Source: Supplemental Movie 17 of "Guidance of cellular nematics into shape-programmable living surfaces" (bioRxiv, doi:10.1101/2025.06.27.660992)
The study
The authors grow NIH-3T3 mouse fibroblasts on flat, fibronectin-patterned surfaces surrounded by a cell-repellent coating. Thin non-adhesive lines in the pattern set the direction in which the elongated cells align, and so the positions of topological defects, spots where the common alignment is lost. They measure forces in these sheets, then release the sheets from the substrate with collagenase.

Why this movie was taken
It is one of a set in which defect placement is varied within an elliptical sheet. Here there are two defects, and the line joining them is rotated relative to the long axis of the ellipse (30° in the movie caption; the related figure legend says 45°). Phase contrast, one panel, no fluorescent marker. Blebbistatin, which lowers contractility, was used before detachment in related experiments; the caption does not say whether it was used here. The printed clock runs from 0 to 2 min; scale bar 250 µm.

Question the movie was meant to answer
What happens to the outline and form of the sheet when it is released, and is this related to how the defects were placed?

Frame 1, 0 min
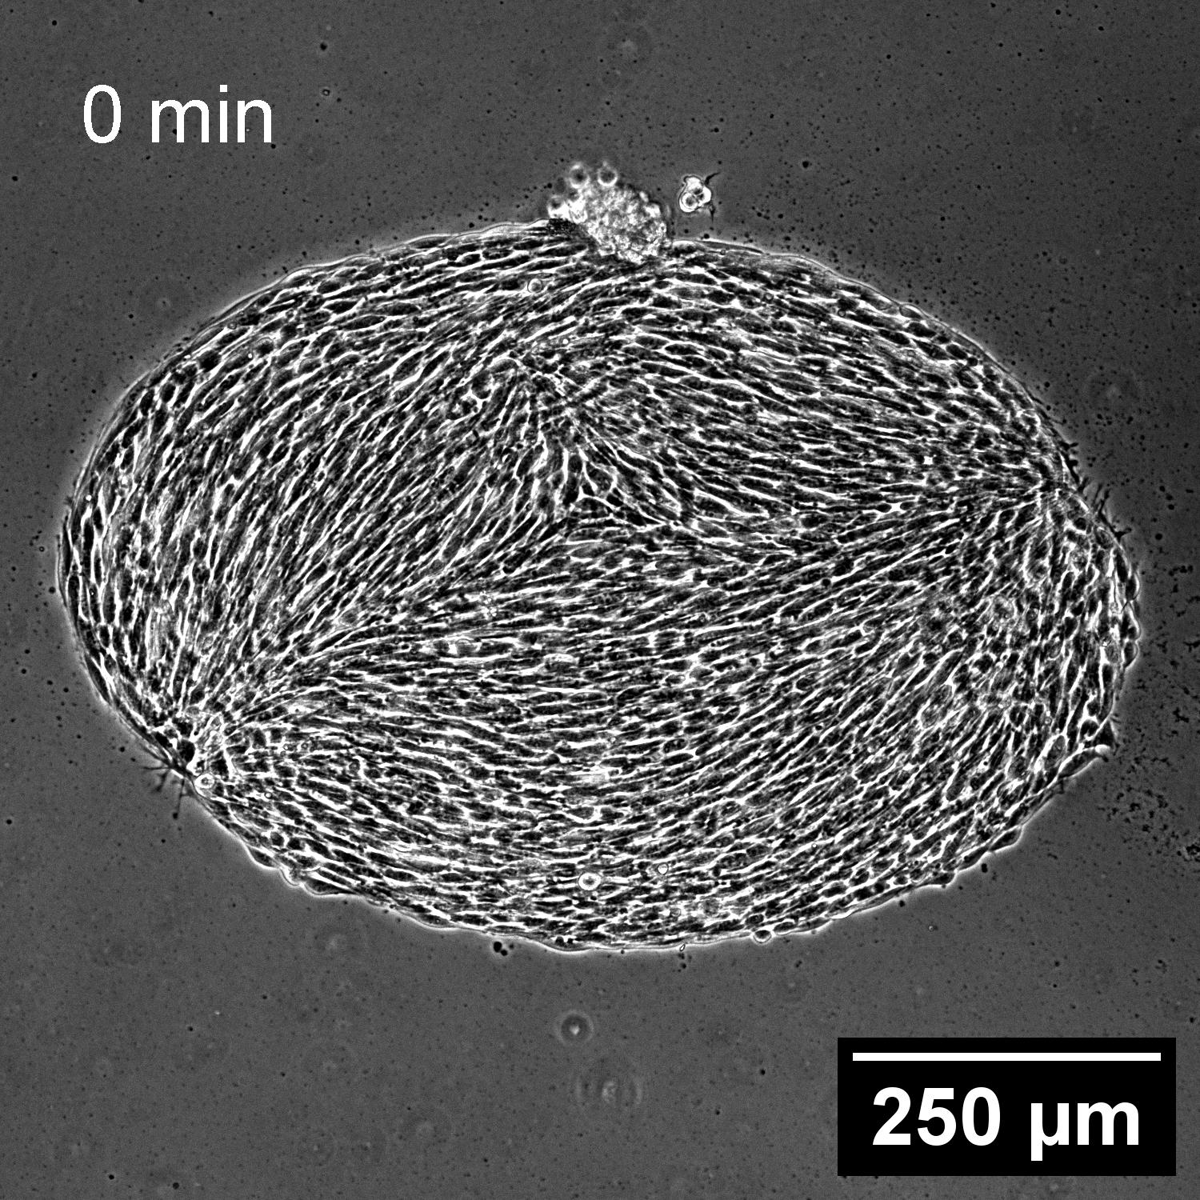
The system is a confluent sheet of NIH-3T3 fibroblasts, elongated contractile cells that pack side by side like a nematic. In fibroblasts generally, actomyosin pulls mainly along the cell's long axis; integrins pass that pull to fibronectin, while cell-cell contacts and matrix carry it through the sheet. Attachment therefore lets the tissue hold tension without changing shape. Collagenase should remove that anchorage, testing whether the built-in pattern of alignment, and so of stress, dictates the free form.

At 0 min the sheet is still spread and essentially flat: its outline remains a smooth ellipse, about 870 by 590 µm, and individual spindle-shaped cells are in focus almost throughout. Rows of cells converge on two +1/2 defects, 40-55 µm inside the margin at opposite ends and about 680 µm apart. These are very probably the two imposed defects, though the line joining them tilts only about 18° from the long axis. Between them, off centre, the cells form a second, probably unplanned pair: a three-armed -1/2 junction with a +1/2 partner about 65 µm away. Its charges cancel, so the net charge of the pattern comes from the two end defects.

Short, thin filaments project beyond the margin near both end defects. They could be retraction fibres from an edge already yielding where tension focuses, or ordinary protrusions; one frame cannot decide. A clump of rounded cells sits on one long edge and might locally disturb release.

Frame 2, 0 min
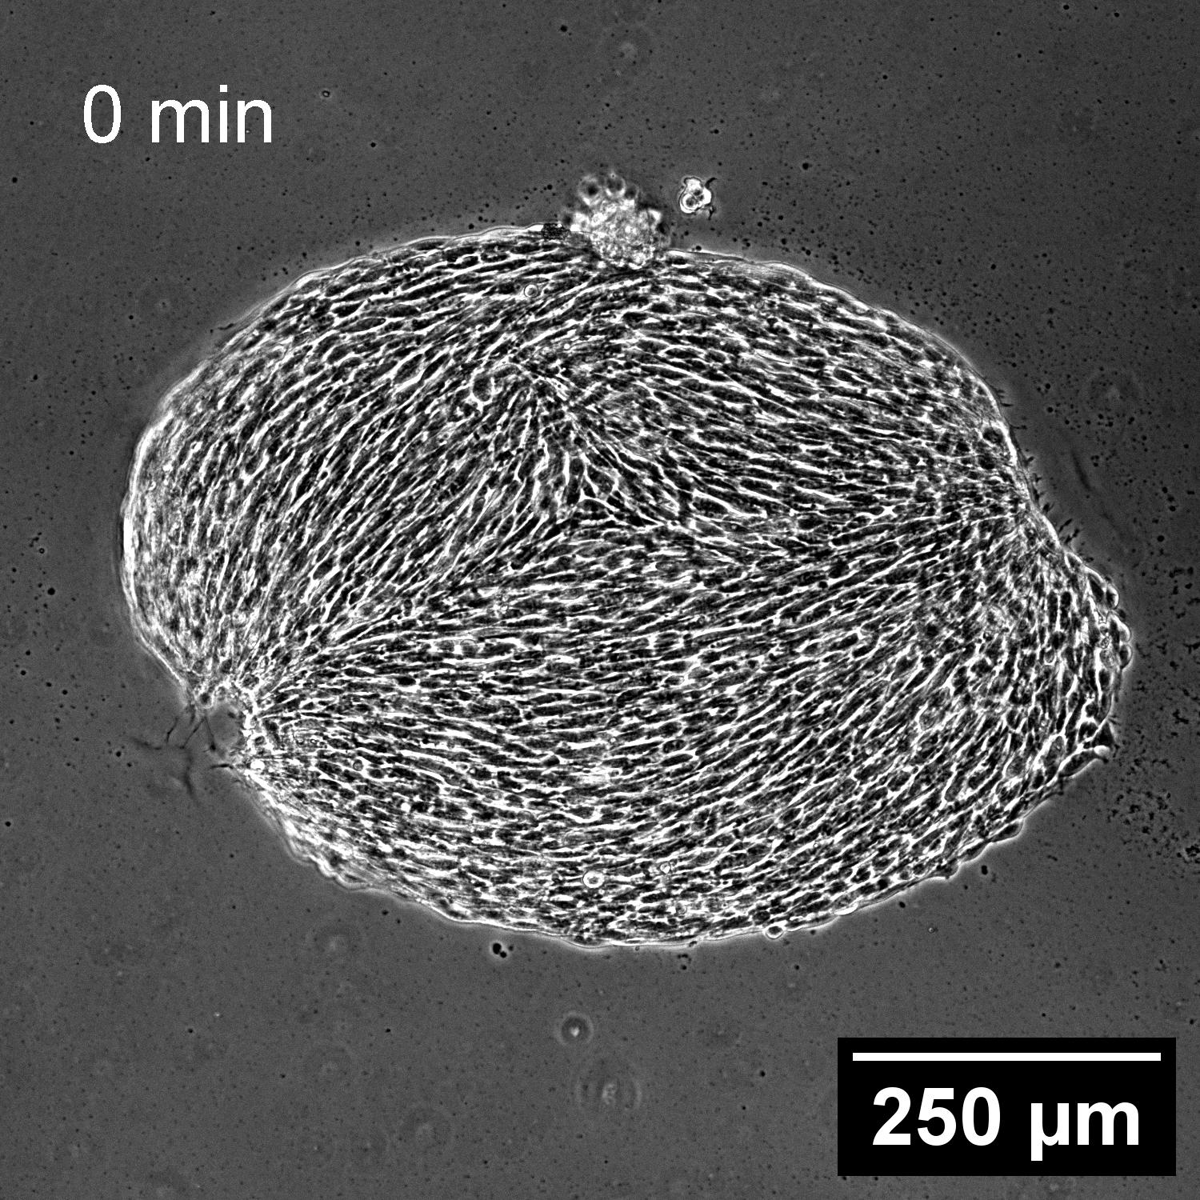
The sheet has begun to release, and it gives way first at its two ends, around the places where cell rows converge. The margin has pulled in by roughly 40-60 µm next to the lower-left defect and about 35 µm beside the right-hand one, within the clock's first minute, while the long edges have barely moved. The left end just above the lower-left defect has come in just as far, so release there covers a stretch of rim. A notch marks the lower-left site; the right-hand site is so far only a shallow dent. The lower-left notch trails thin strands to residues outside the sheet, so the filaments there now look like retraction fibres and remaining anchors rather than ordinary protrusions.

Cell rows and the central three-armed junction keep their arrangement. Such fast shortening without cells visibly changing neighbours suggests recoil of stored tension, not migration. Rows focused on each defect probably pull the edge inward along their length once collagenase weakens its hold, although locally weaker adhesion could also set the order. The left rim has turned bright and blurred, probably lifting or curling, whereas the ragged lower-right margin has hardly moved and is probably still attached. Release is therefore uneven, and the present outline partly reflects that.

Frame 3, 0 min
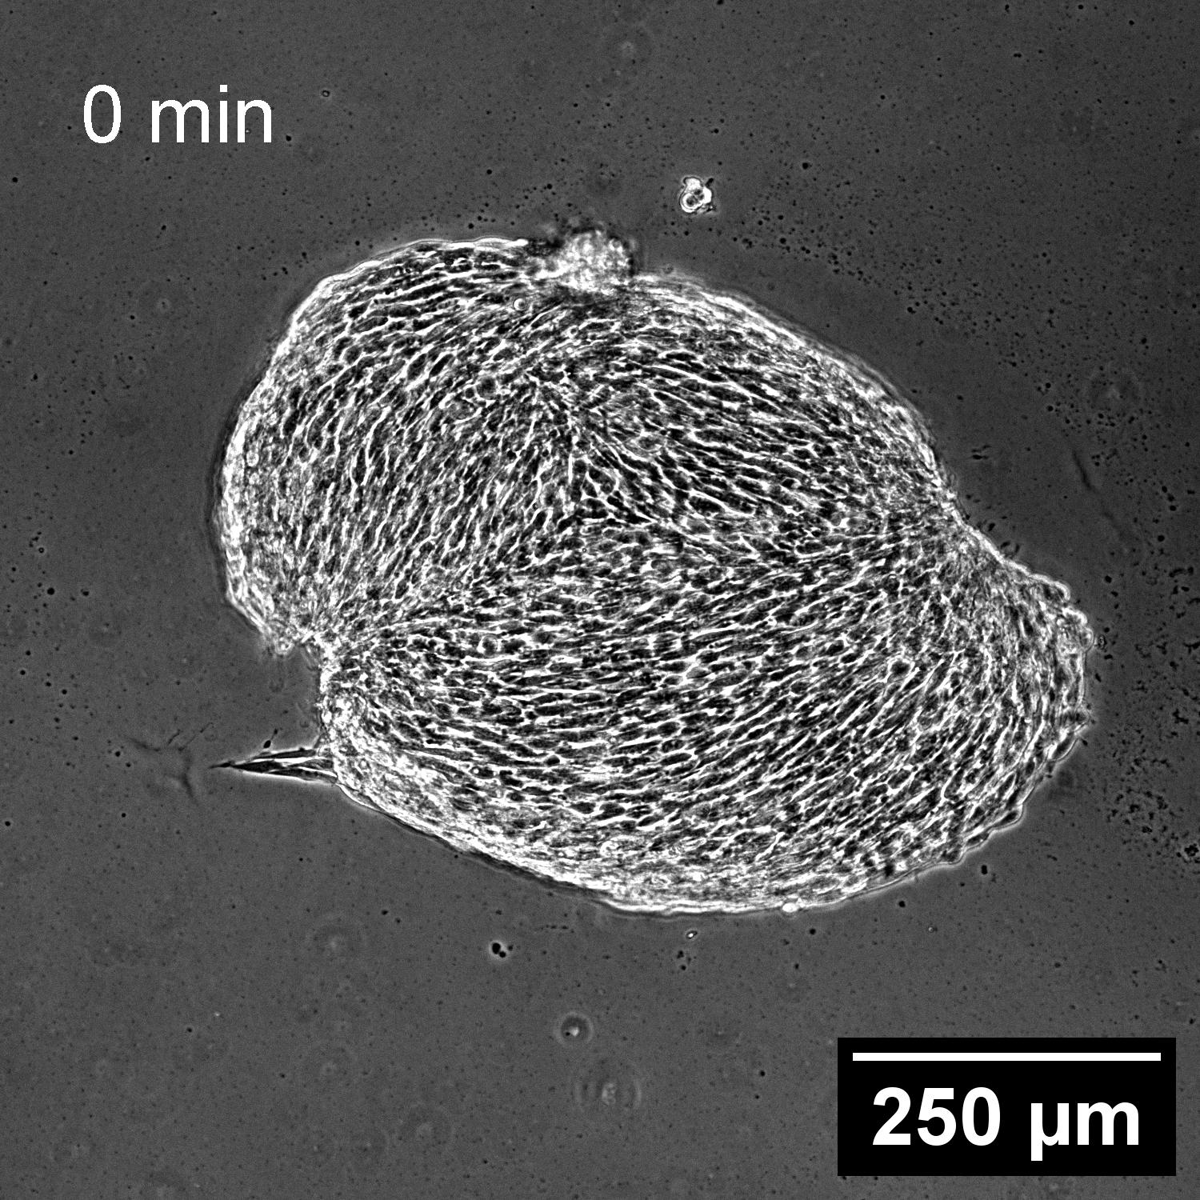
The sheet is shortening mainly along the line joining the two defects, so the imposed tilt is emerging in its outline. The distance between the notches has fallen by about 20%, to roughly 520-540 µm, all before the clock reaches 1 min. The whole outline has shortened by about 15% along the defect line but only 2-3% at right angles to it. The outline's longest axis has consequently swung by about 20° away from that of the original ellipse, to the opposite side from the defect line. Most cell rows between the notches run roughly along the defect line, so directed actomyosin tension probably drives the recoil; detached NIH-3T3 sheets elsewhere also contract most along the cells (PMC13274700). Uneven detachment could still exaggerate it.

The lower-left notch has deepened, dividing the margin into two lobes. Beside it, a few cells are drawn into a taut spike whose tip stays near the old margin, a surviving anchor that shows the edge is under tension. The left and lower rims are broader, brighter and blurred, consistent with thickening or curling out of plane. The ragged lower-right margin has now retreated about 30 µm, so its attachment is yielding too. The three-armed junction persists, so cells are deforming together without visible rearrangement.

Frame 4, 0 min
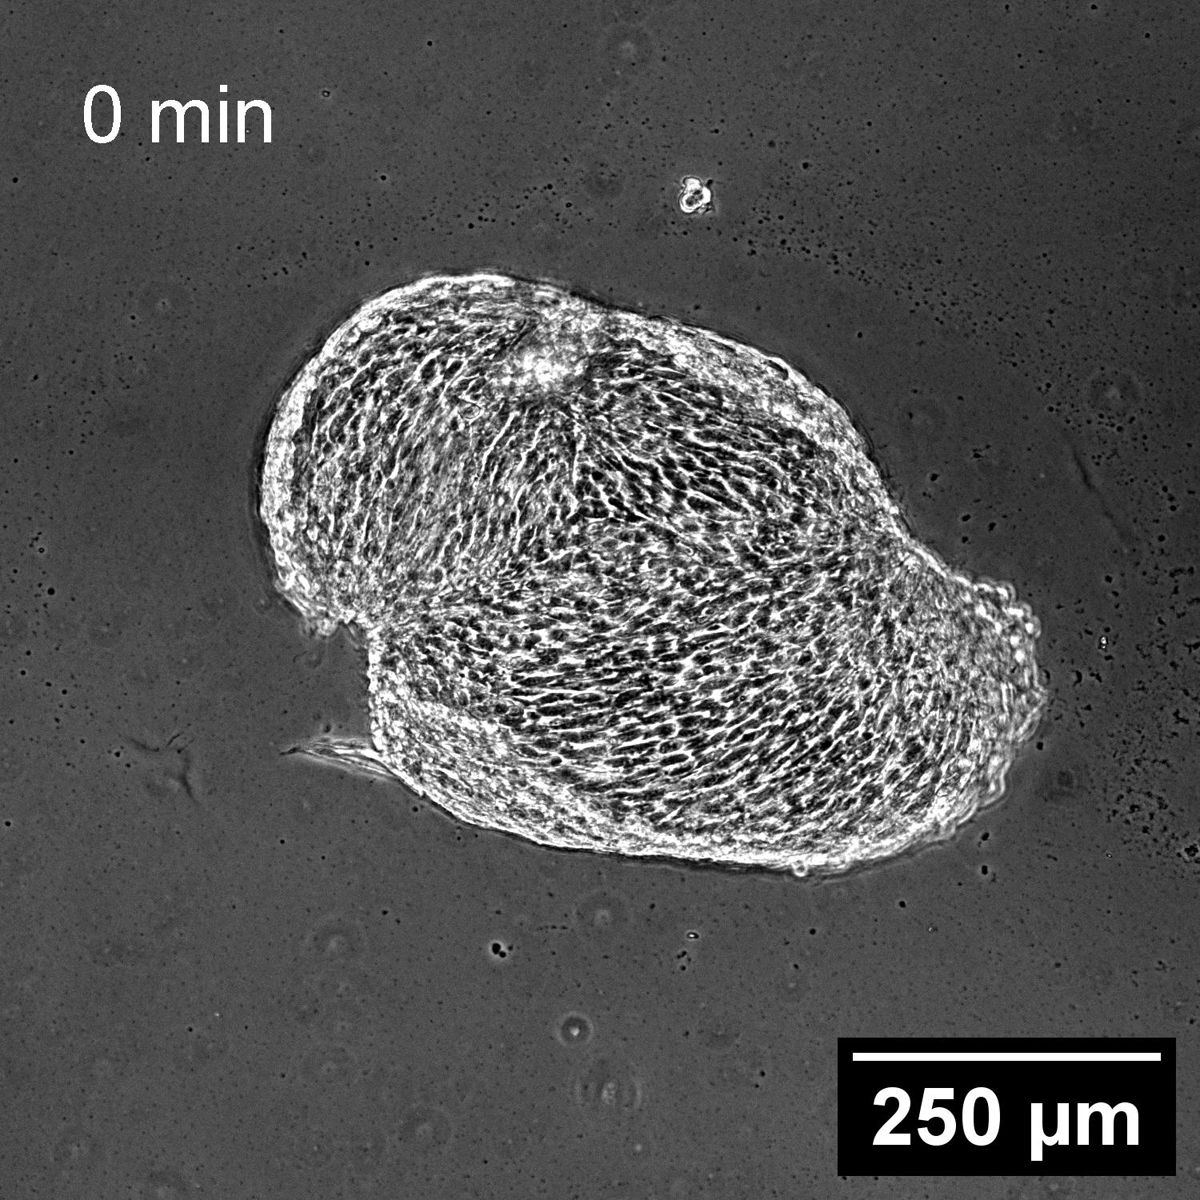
The sheet is now curling out of plane as well as shortening, and it appears to have lost its last obvious anchor. The rounded-cell clump shows the curl best: it sat on the upper margin and now lies about 70 µm inside a smooth new edge. The rim has therefore probably rolled over, carrying the clump onto the sheet's face. Broad bright bands, sharply bounded inside the lower-left lobe, suggest similar folding elsewhere. A contractility difference between the sheet's two faces could cause this, as could uneven shortening within the plane of the sheet; phase contrast cannot show which, or which way the rim rolls.

The taut spike has let go: its tip has recoiled about 60 µm and its cells have lost their sharp outline. The lower-right margin retreated another 40 µm, probably also free.

The notch-to-notch distance fell a further 16%, to about 440 µm. Height now dropped about 11%, so shrinkage is less one-directional than before, though rolling accounts for part of it. The two notches and three-armed junction persist, so the alignment pattern still marks the form.

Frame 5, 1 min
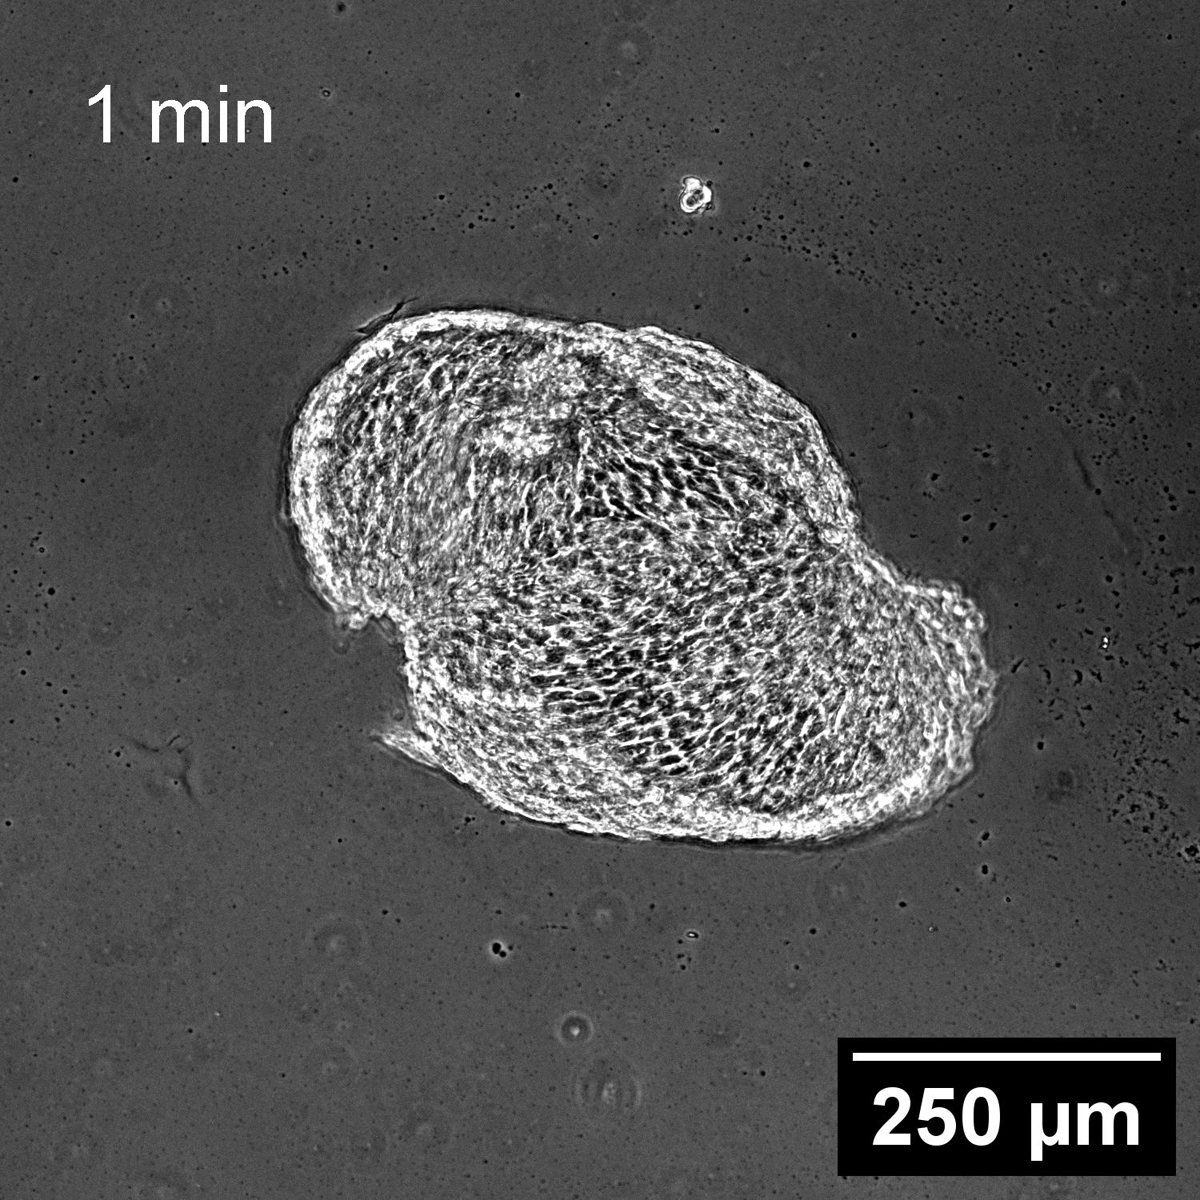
The freed sheet keeps contracting, more slowly but still chiefly along the defect line, as expected if the stored tension is running down while cell alignment still sets its direction. If frames are evenly spaced, the sheet's projected area now falls by about 19%, against 22-23% in each of the two steps before. The notch-to-notch distance shrinks by about 60 µm, to roughly 380 µm. That is about 14%, against only about 8% for the diagonal joining the two lobes, much the same bias as in the previous step. The sheet therefore stays longest from upper left to lower right, with its long axis now turned about 30° from the original ellipse's.

The rims are also rolling further. The rounded-cell clump lies deeper inside the margin, and a broad overlapping band has spread along the upper-right edge. Some apparent area loss is thus folding.

Central cells look shorter and more crowded, probably thickening as they shorten, while their rows and the three-armed junction persist. The lower-right margin has withdrawn another 40 µm, and the old spike's tip about 75 µm, supporting free retraction. Whether myosin is still pulling or the tissue is only recoiling elastically remains unresolved.

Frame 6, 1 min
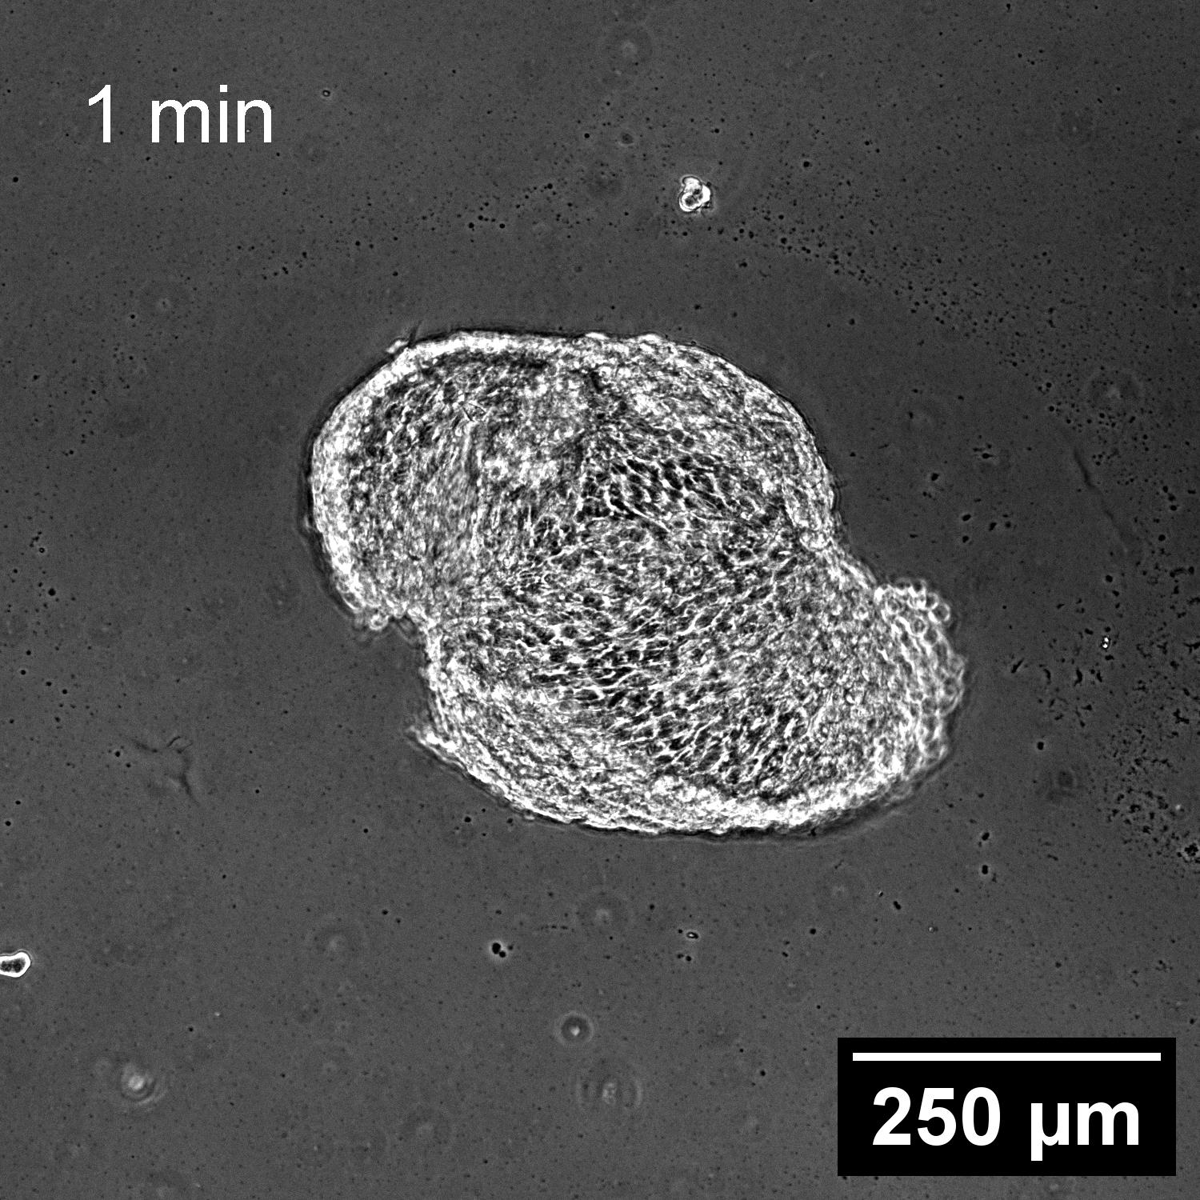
The freed sheet is still contracting, but it is slowing, and the defect line is no longer the favoured direction, as expected if most of the directional tension has been spent. The notch-to-notch distance falls only about 30 µm, to roughly 345 µm (about 9%), about half the previous step if frames are evenly spaced. The lobe-to-lobe diagonal shortens almost as much, by about 8%, so the sheet keeps its new long axis across the defect line instead of rounding up. Only the line between the upper-right and lower-left flanks, where the rim is folded over, shortens clearly less, by about 3%; the doubled tissue there may resist compression.

The old spike has drawn in another 30 µm and nearly merged with the margin, while the lower-right edge has retreated about 25 µm. The overlapping band along the lower-left edge has widened and fewer central cells remain sharply resolved, suggesting continued curling and thickening. The rounded-cell clump, however, sits no deeper than before, so rolling has probably stalled there.

Cell rows still point toward both notches, and the three-armed junction survives beside a dark crease, arguing against neighbour exchange. Slowing alone cannot separate passive recoil from myosin pulling against growing compressive resistance.

